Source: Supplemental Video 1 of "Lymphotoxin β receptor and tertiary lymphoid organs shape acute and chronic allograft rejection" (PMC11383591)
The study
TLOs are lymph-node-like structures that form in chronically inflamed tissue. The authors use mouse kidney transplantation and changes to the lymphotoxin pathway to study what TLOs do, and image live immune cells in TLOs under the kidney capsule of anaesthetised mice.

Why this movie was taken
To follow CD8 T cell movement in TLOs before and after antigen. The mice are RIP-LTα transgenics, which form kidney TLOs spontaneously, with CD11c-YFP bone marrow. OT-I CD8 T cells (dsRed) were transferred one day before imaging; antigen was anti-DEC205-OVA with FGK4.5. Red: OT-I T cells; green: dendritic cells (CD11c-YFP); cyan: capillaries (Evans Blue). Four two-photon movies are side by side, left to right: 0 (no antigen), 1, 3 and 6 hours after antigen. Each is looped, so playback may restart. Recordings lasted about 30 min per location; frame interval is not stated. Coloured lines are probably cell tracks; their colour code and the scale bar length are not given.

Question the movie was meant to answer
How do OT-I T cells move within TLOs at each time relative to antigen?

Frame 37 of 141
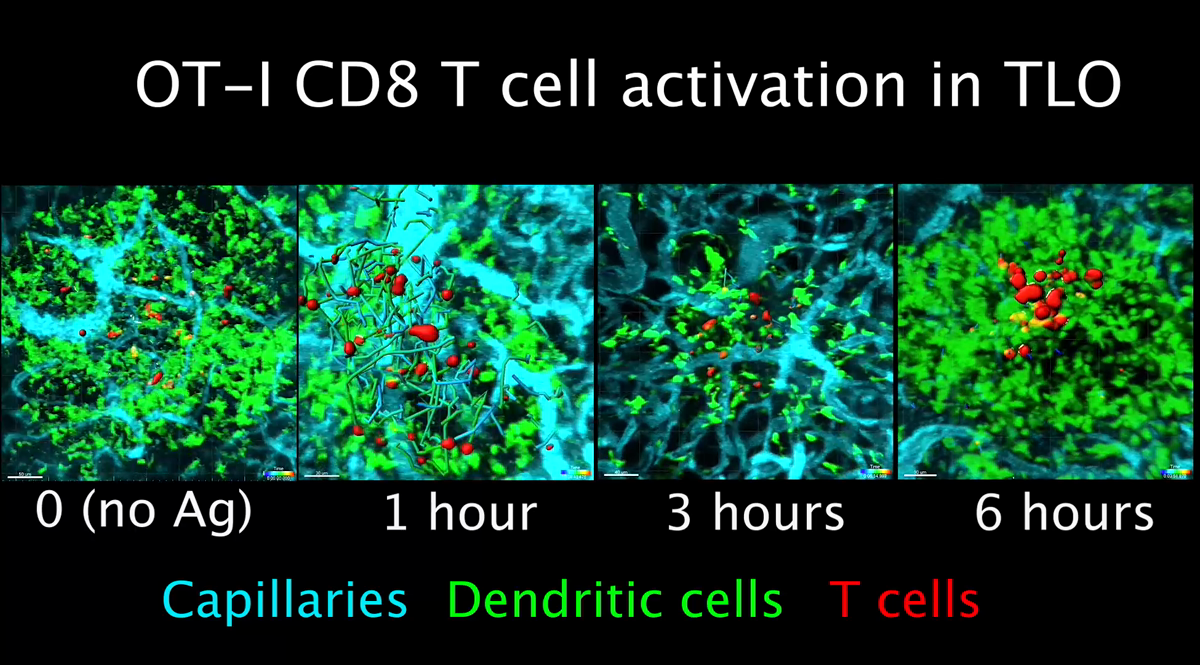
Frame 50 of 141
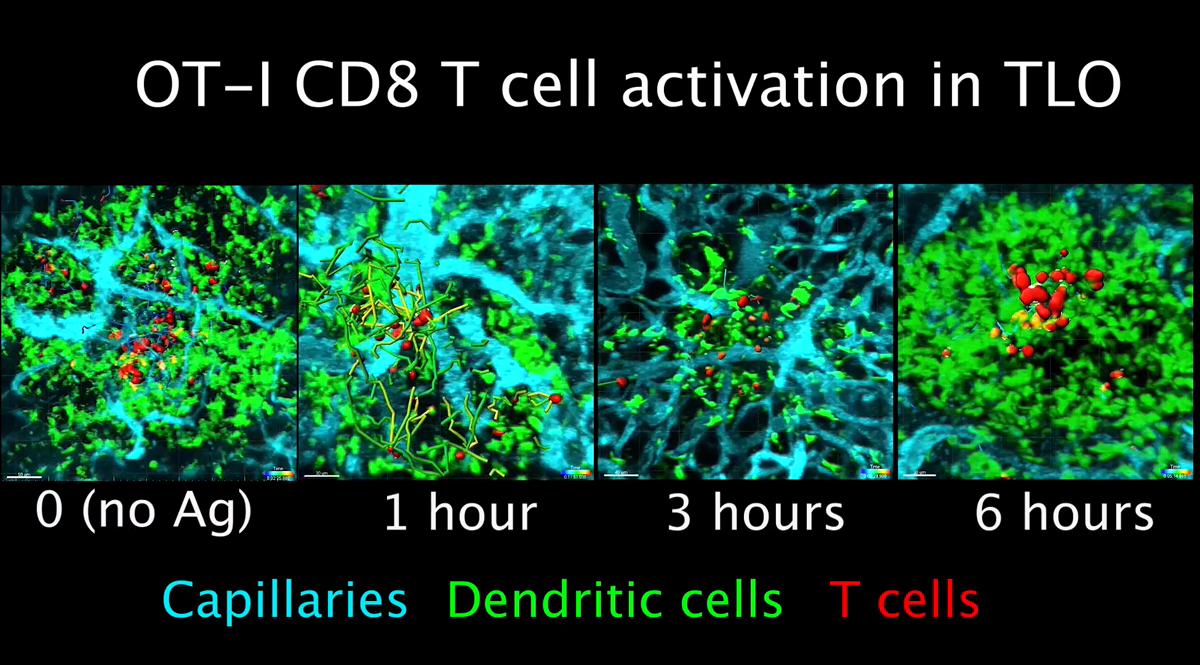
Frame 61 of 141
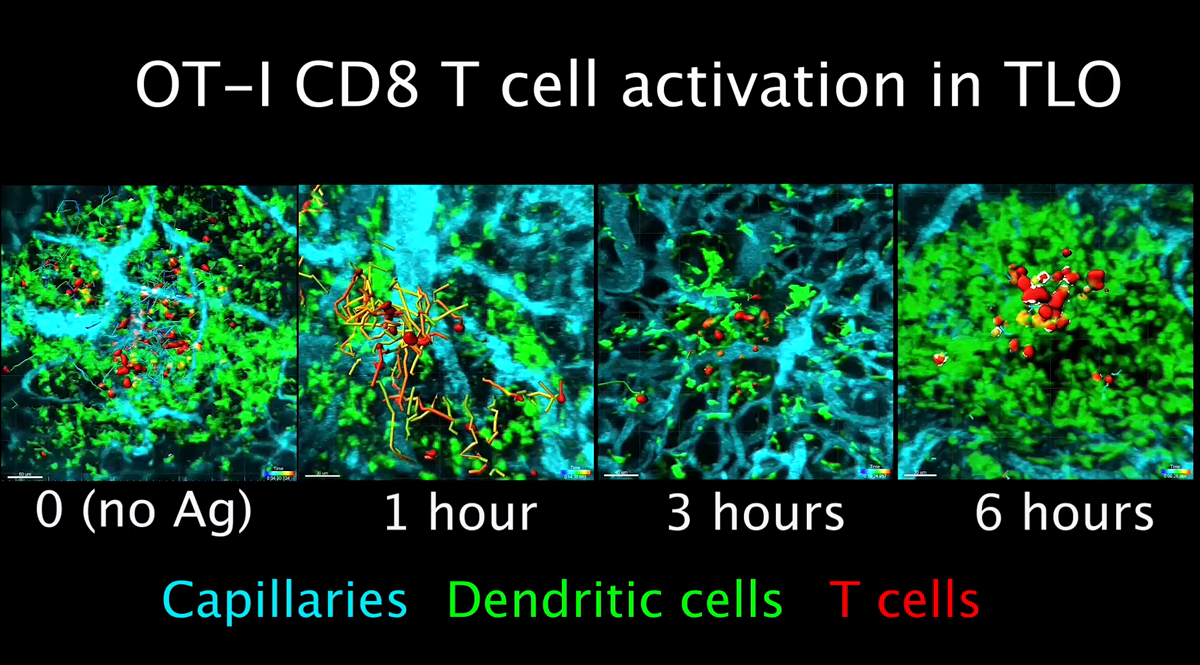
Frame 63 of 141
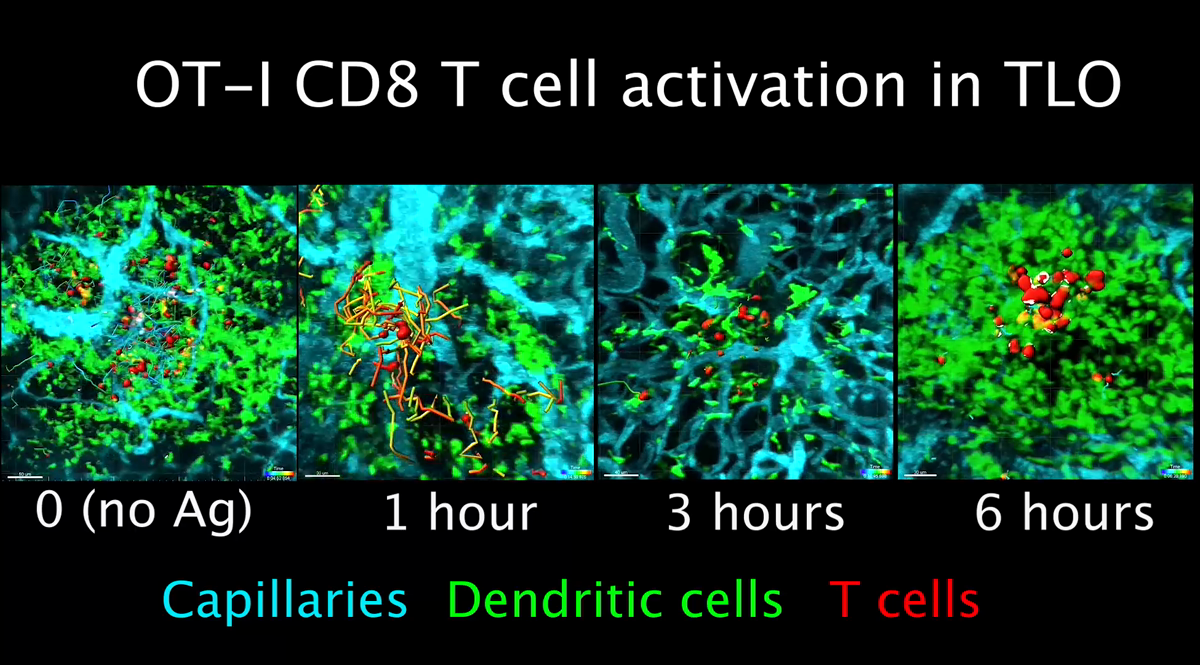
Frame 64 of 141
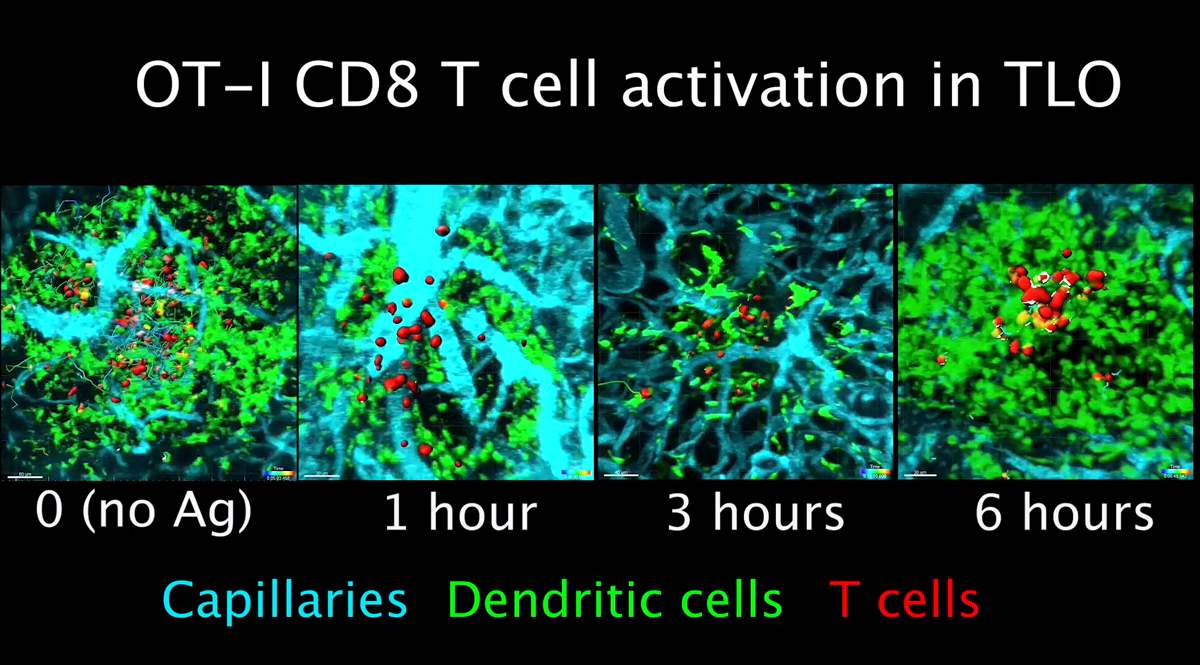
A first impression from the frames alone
Within one recording, the search narrows from broad runs to a dense local knot of turns. Seen: early tracks at 1 h are long, smooth and spread over most of the field (frames 5-21). Later segments beneath the large vessel are shorter and more angular, and form a tangle (frames 49-63). Inference: this could be the first sign of antigen recognition or of chemokines from activated dendritic cells, a confined-search state before arrest, developing within minutes. Erased old segments, loss of detected cells and vessel dimming could exaggerate it, and later loops are only replays.

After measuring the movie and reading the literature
Late T cell paths crowd together; cause unresolved
In the only one-hour recording, T cell paths drawn late occupy about half the area of early ones, but no change in how sharply or straight individual cells move could be found, and the crowding comes with a change in the imaged tissue and fewer detected cells.

The tests that would settle this cannot be run: depth-matched z-stacks, a repeat 1 h recording, and an antigen-free control with enough trackable cells. Everything below comes from one recording; later playback is a replay.

What is seen. T cell paths drawn late are more compact. Half of the track ink fills about 14% of the panel at frames 16-22 and 6-8% at frames 56-63. Detected cell positions narrow too, from 0.102 (312 detections) to 0.061 (86) with a strict threshold and from 0.129 (547) to 0.086 (278) with a loose one. Losing cells at random would give this in 22% of draws with the strict threshold but 1.5% with the loose one, whose late detections are partly contaminated by orange tracks. So the compaction is probably more than simple thinning.

What is not seen is a change in the search itself. Median turns are 33, 35 and 25 degrees in successive windows and steps 5.2, 6.0 and 6.0 px (135, 48, 17 turns). Straightness over about a minute is 0.79 early (72 windows) and 0.76 late (25). The same code reads arrested 6 h cells as 0.33-0.37. One result goes the other way: with a tighter linking gate, net displacement falls from 15.2 to 10.5 px (64 and 19 windows), with overlapping intervals. Late samples are small, so a modest confinement could hide.

Nor do cells gather into the knot. Its share of detections is unchanged (0.60 to 0.63 strict, 0.54 to 0.56 loose) and its ink is the same (1004 and 1023 px); paths disappear mainly below it.

What else changes. At frames 28-31 the background decorrelates and vessels move 8-10 px. But narrowing begins only near frame 43, about 12 frames later, next to a smaller background dip at 40-42 and a fall in strict counts. The large shift is therefore not its immediate trigger. I still favour a changed and reduced set of tracked cells, at about 60%; depth movement is inferred, and the cause is untested.

The paper's Figure 4C pools tracks and reports no within-recording change; its arrest coefficient at 1 h equals that without antigen (p>0.9999). The nearest paper opened, PMC6743022, finds slightly lower meandering before slowing in virus-draining lymph nodes over a day. A minutes-scale confined search in a kidney TLO would be new, but is not supported here.

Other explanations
1. Antigen- or chemokine-driven confined search before arrest (about 8%). For: compact late cells, arrest at 3-6 h, one gate with lower net displacement (19 vs 64 windows). Against: turn, step and straightness unchanged; same knot-box share; paper's arrest coefficient 0 h vs 1 h p>0.9999 (Fig. 4C). Decisive controls (OVA-free antibody, receptor blockade, repeat recordings) do not exist here.
2. Real redistribution or exit of cells unrelated to antigen, or normal T-zone shape at this depth (about 20%). For: narrowing follows the large shift by about 12 frames and exceeds random loss. Against: cannot be separated from volume change without z-stacks.
3. Dimming or detection loss alone (about 10%). For: fading vessels and counts. Against: random thinning usually does not give this compactness at loose thresholds.
4. Frame-rate change (about 2%). Against: steady clock.

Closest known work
PMC6743022 (opened, passages; nearest): antigen-specific T cells in virus-draining lymph nodes show a slightly lower meandering index at 24 h while still fast, then slow at 48 h. Same idea of tortuosity before slowing; differs in organ, antigen and timescale. Left as new would be a change within minutes in a kidney TLO, and that is what the measurements do not support. PMC10672806 (opened, passages): turning and confinement compared across tissues, naive lymph-node cells least confined. PMC11383591 (source, opened): pooled slowing between time points only. PMC6049032 and PMC3543396 (abstracts only, not opened): acquisition and tissue-motion artefacts in intravital tracking.

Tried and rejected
Frame-rate change: rejected. Loop splice: restart is at frame 64. My earlier claims that the narrowing follows directly from the frame 28-31 shift, and that cells fell to under a third, were narrowed: onset is near frame 43, and at loose thresholds counts only halve (30.4 to 15.4 per frame). Early calls (2, 7, 8, 13-15, 17, 18, 29) cropped the lowest panel rows; ink, counts, steps and turns were redone on the full panel, background correlations were not. Detection of new segments was swamped by flicker. Linking is imperfect: an 8-frame null gives 12-15 px against 5-6 px.

